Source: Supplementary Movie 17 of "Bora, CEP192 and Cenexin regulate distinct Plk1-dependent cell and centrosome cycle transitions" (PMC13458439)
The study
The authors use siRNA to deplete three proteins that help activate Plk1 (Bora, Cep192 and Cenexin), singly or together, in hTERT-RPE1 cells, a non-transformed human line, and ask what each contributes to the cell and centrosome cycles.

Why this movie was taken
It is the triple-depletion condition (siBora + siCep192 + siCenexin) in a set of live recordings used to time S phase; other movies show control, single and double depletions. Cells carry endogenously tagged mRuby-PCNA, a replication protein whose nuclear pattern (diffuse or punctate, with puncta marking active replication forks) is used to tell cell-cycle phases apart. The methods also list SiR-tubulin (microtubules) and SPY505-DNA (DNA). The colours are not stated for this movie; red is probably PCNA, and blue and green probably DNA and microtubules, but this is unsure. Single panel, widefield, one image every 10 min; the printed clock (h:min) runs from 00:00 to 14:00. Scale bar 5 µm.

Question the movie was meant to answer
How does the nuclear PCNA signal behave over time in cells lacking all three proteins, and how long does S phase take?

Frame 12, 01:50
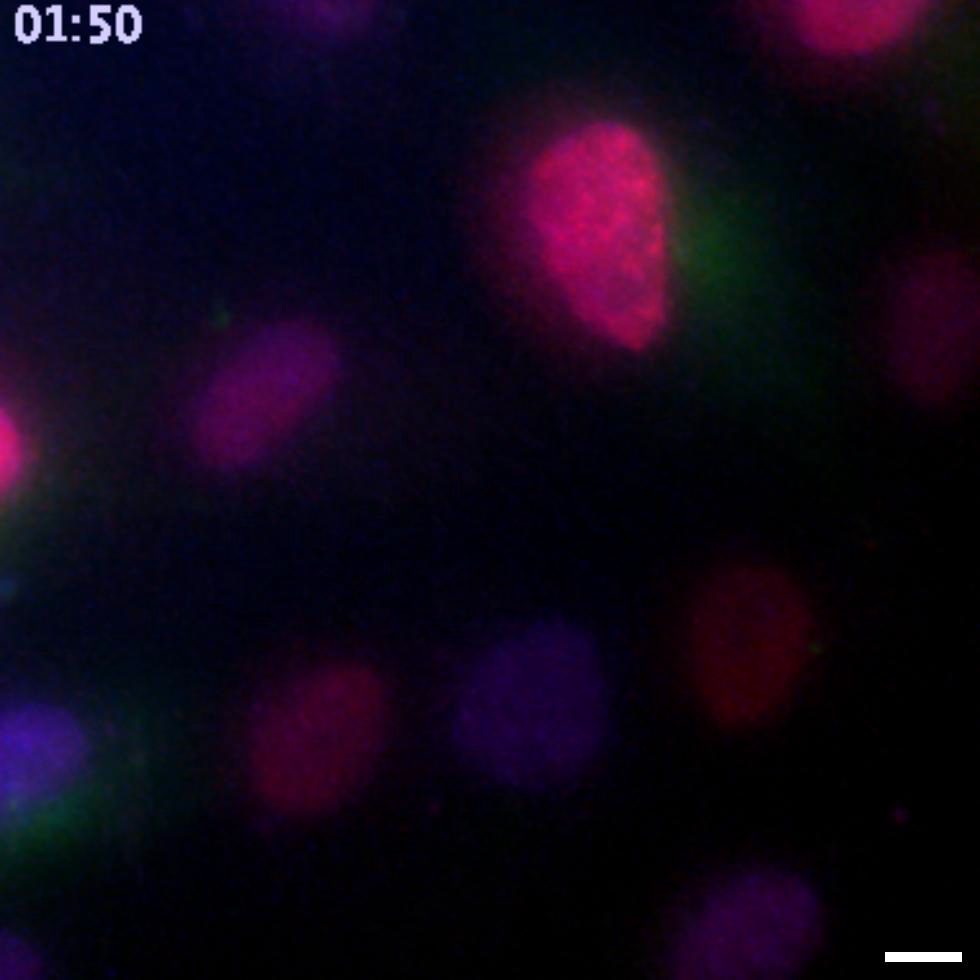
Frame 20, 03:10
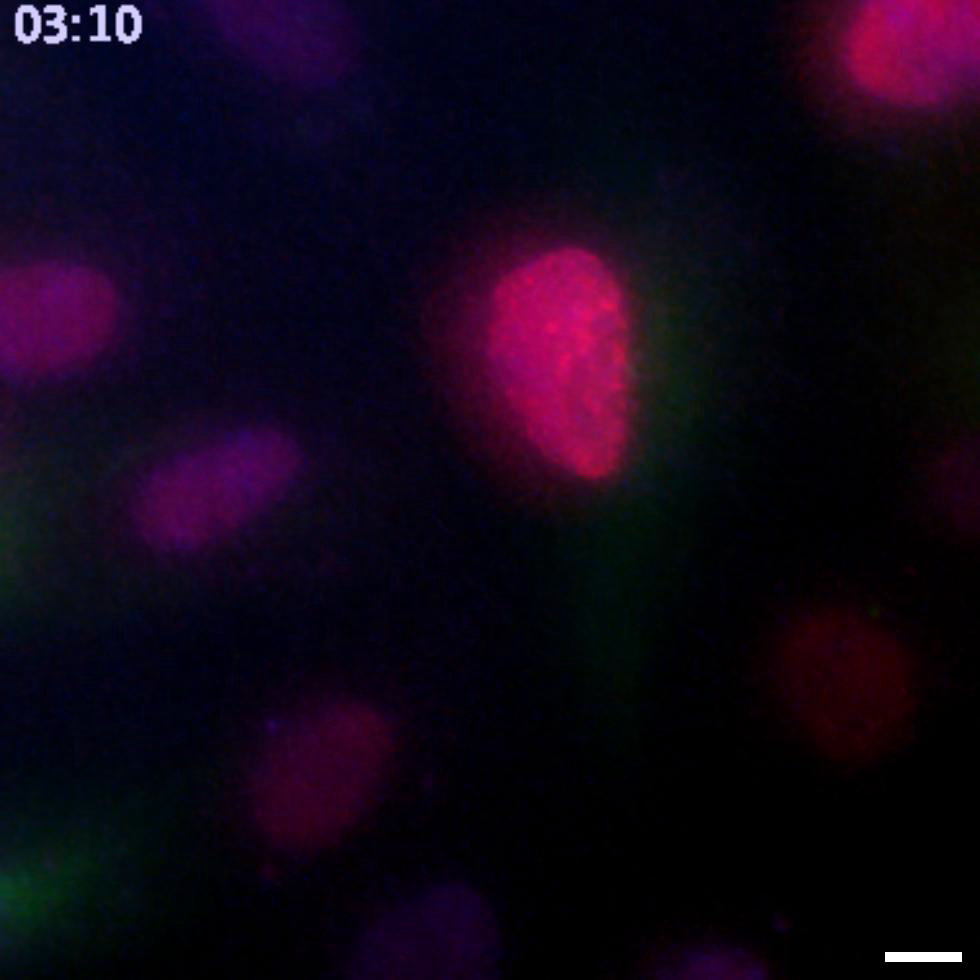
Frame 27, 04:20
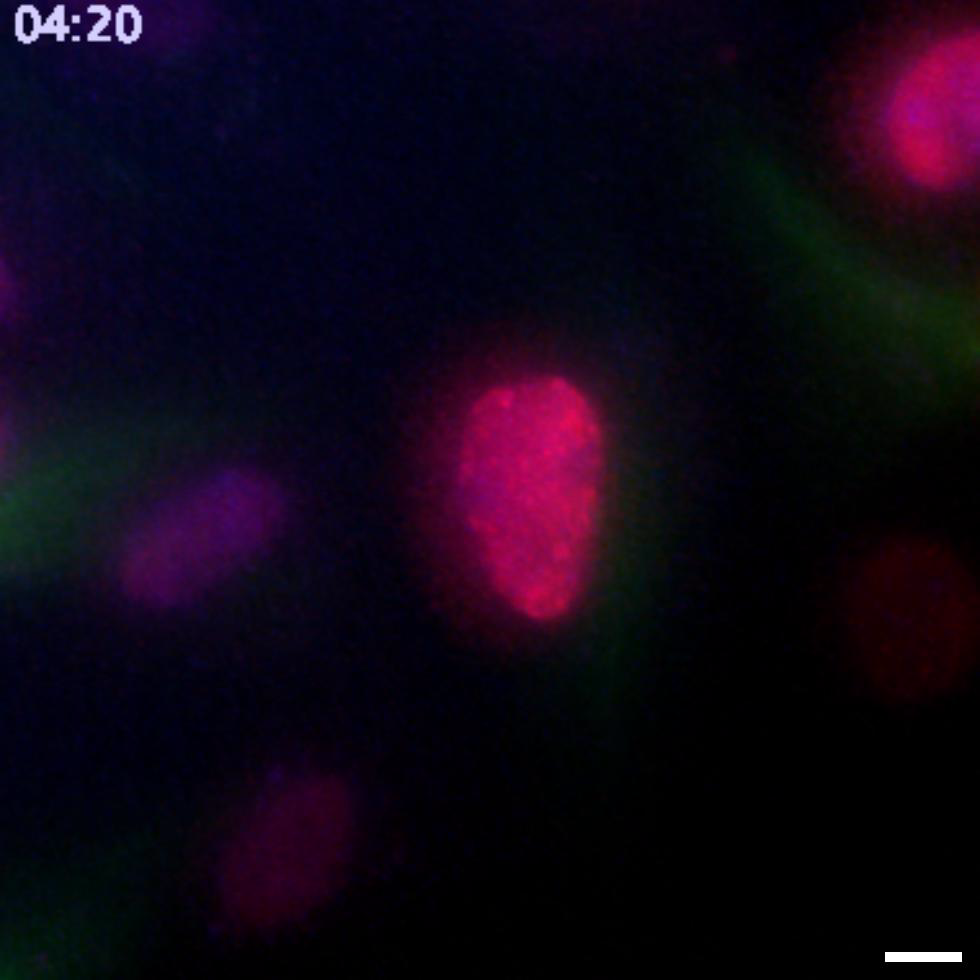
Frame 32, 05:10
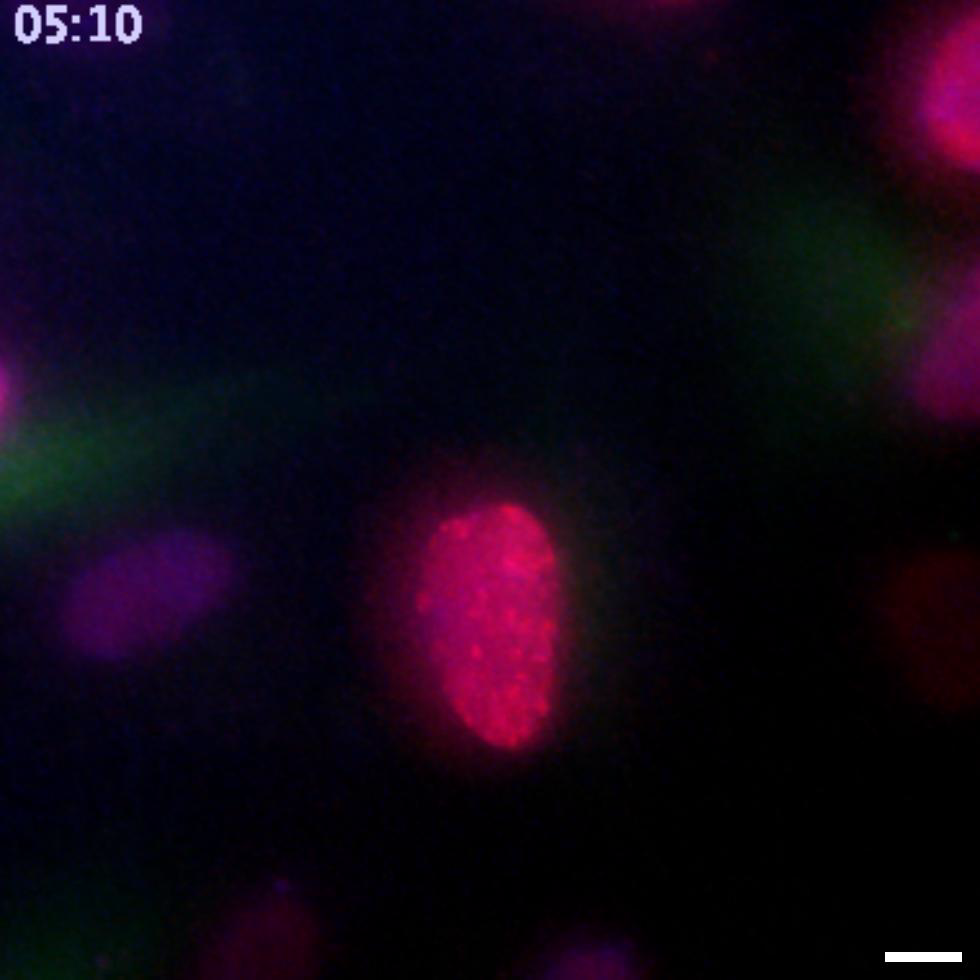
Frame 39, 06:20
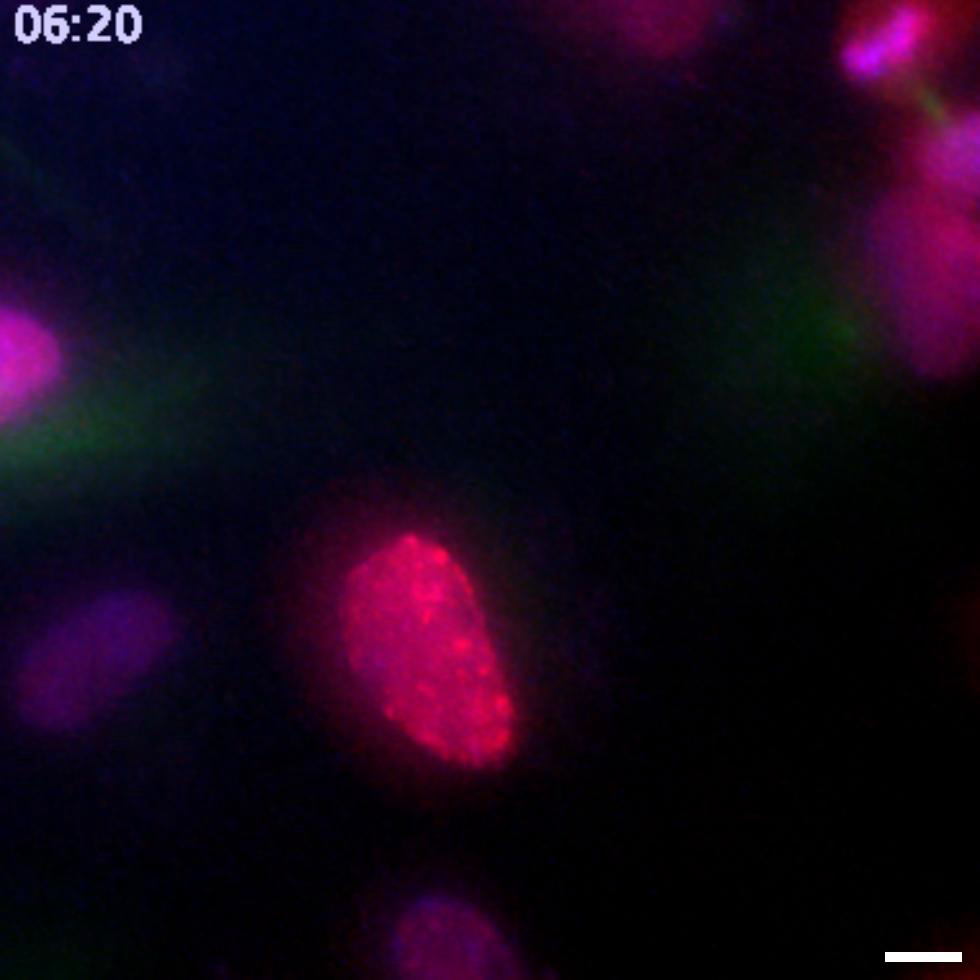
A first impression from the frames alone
S phase with resolvable PCNA foci lasts at least about 11.5 h in one cell, then ends normally. Seen: PCNA is granular by 01:50 (mottled from 00:00), focal from about 03:10, coarse from about 09:00 and diffuse by 13:40. Onset is not seen, so the duration is a minimum. Known: RPE1 S phase is usually well under this length. Inference: the cell replicates slowly but completes, in the normal order of patterns. The finer patterns take most of the time, so the slowing is not limited to late heterochromatin. This is one selected cell; dye, light or replication stress could contribute as well as low Plk1 activity.

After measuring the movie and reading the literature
Slow DNA copying after triple knockdown: already reported
One human cell lacking three helpers of the kinase Plk1 takes at least 11.5 hours to copy its DNA and then finishes in the usual order, which fits the source paper's own report of a slow S phase of about 10 hours after loss of one of them, Cep192, with no further delay when the others are lost too.

The cause of the slow S phase cannot be tested in this movie. It shows one chosen cell, with no rescue and no view of S-phase onset, and the paper's plot for the triple depletion (Fig. S3) was not among the files supplied.

What is seen is sound. PCNA gathers into spots where DNA is being copied: fine at first, large and clumped late, gone at the end. One of one followed nucleus is mottled at 00:00, clearly spotted by about 06:00, most granular at about 12:40 and even by 13:40. S phase lasts at least about 11.5 h, or 13.5 h if the opening mottle counts. The mottle is faint, only 1.16-1.21 times the post-S level, so the starting point is a visual judgement.

Of four depletion clips opened, three could be timed, and all three are long: 12.5 h for siPlk1, 9.7 h for Cep192+Cenexin, 9.3 h for Bora+Cep192. The one control clip loses its foci at 4.2 h. The siCep192 clip gave an unreliable 6.3 h and is not counted.

The paper already reports this. S phase takes 3.88 h in controls and 9.57 h after Cep192 depletion, with no further delay on co-depletion. Flow cytometry shows more S-phase cells, reversed by normal Cep192 but not by a mutant that cannot bind Plk1.

Three results weaken parts of the interpretation. First, the control clip opens with obvious foci, so its early S phase may be missing, and the statement that the fine patterns are slowed has no true comparison. Opening granularity does not sort by treatment, however. Second, RPE1 S phase is not always far below 11.5 h: another PCNA study reports 7.6-10.1 h across three lines including RPE. Third, the paper's drop in PCNA foci was counted at 8 h after release, when Cep192-depleted cells, entering S at about 11.5 h, would mostly not have started; that leaves reduced origin firing less certain than slow progression.

I first read late S phase as near normal in the triple cell. A test at matched resolution went mostly against that: the strongly spotted stage lasts 3.2 h in the control and 5.7-8.5 h in four timed depleted cells, counting the triple. One contrast-dependent measure points the other way. With one cell per condition, neither version is established.

Cep192-dependent Plk1 activity remains the likeliest cause of the population effect, about 70%. Blind scoring of early, middle and late stages in unedited recordings, from mitosis onward, would settle the open question of which stages lengthen.

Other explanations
(1) The contrast is partly set by when an observer first calls foci: about 20% as the main cause, likely a contributor. For: the control clip opens at 1.37-1.43x its post-S level with obvious foci, the triple at 1.16-1.21x with mottle. Paper control mean 3.88 h is well below the 7.6-10.1 h range across RPE, U2OS and H9 cells in Chao et al., also scored from PCNA foci (the RPE value alone was not read). Against: the opening ratio does not sort by treatment (siPlk1 1.65-1.69x, Bora+Cep192 1.33-1.34x, Cep192+Cenexin 1.11-1.14x), thresholded focal stages are also longer in depleted cells, and the flow cytometry does not depend on foci.
(2) Dyes, light or transfection load: about 5% for the population effect. The methods list one imaging protocol with both dyes. Not excluded in this cell.
(3) Natural variation in a picked cell: about 5% for the population effect; not excludable for this cell, which lies about 0.7-1.4 SD above the siCep192 mean.
(4) Cell swap, missing frames or display scaling: under 1% for the timing.

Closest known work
Nearest: PMC13458439 (source, opened): same long S phase, in populations, with co-depletion covered in text. What is left as new: nothing established; only the untested question of which S-phase stages lengthen.
PMC6423720 (Chao 2019, opened, passages): same PCNA-foci scoring, S phase 7.6-10.1 h across three lines including RPE; no Plk1 or Cep192.
PMC5464964 (Zerjatke 2017, opened, passages): endogenous mRuby-PCNA in RPE-1; says the first small foci are hard to identify at low resolution; no depletion.
PMC3359159 (review, opened, passages): Plk1 acts in replication through Hbo1 and Orc2, and an unphosphorylatable Orc2 delays S phase; no Cep192.
PMC12630137 (opened, passages): DAB2IP-PLK1-HBO1 promotes origin firing; different upstream factor.
PMC6039720 (opened, passages): nuclear PLK1 target phosphorylation in RPE appears as PCNA foci vanish; bears on, and sits uneasily with, a role for Plk1 within S phase.

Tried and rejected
My first reading that the last 2-3 h look alike in triple and control, leaving late S phase normal: withdrawn, because longer focal stages appear at most thresholds. Absolute granularity thresholds: rejected, post-S baselines differ between movies (0.041-0.069). First tracking merged neighbouring nuclei in main frames 61-65 and in the control; replaced by local watershed, which still drops single frames. Automatic dating of onset: rejected, opening mottle is too near the post-S level. siCep192 (Movie 12): hand-guided tracking gave foci loss at about 6.3 h, not the 08:40 of the Fig. 3B diffuse still; at 0.17 um per pixel its peak is only about 1.5x base and the crops are unclear, so it is counted as untimed. The bright-area and p99 measures also disagree in rank: p99/median above 1.6 gives 3.0 h in control and 0.0 h in the triple, a measure dependent on display contrast and clipping.

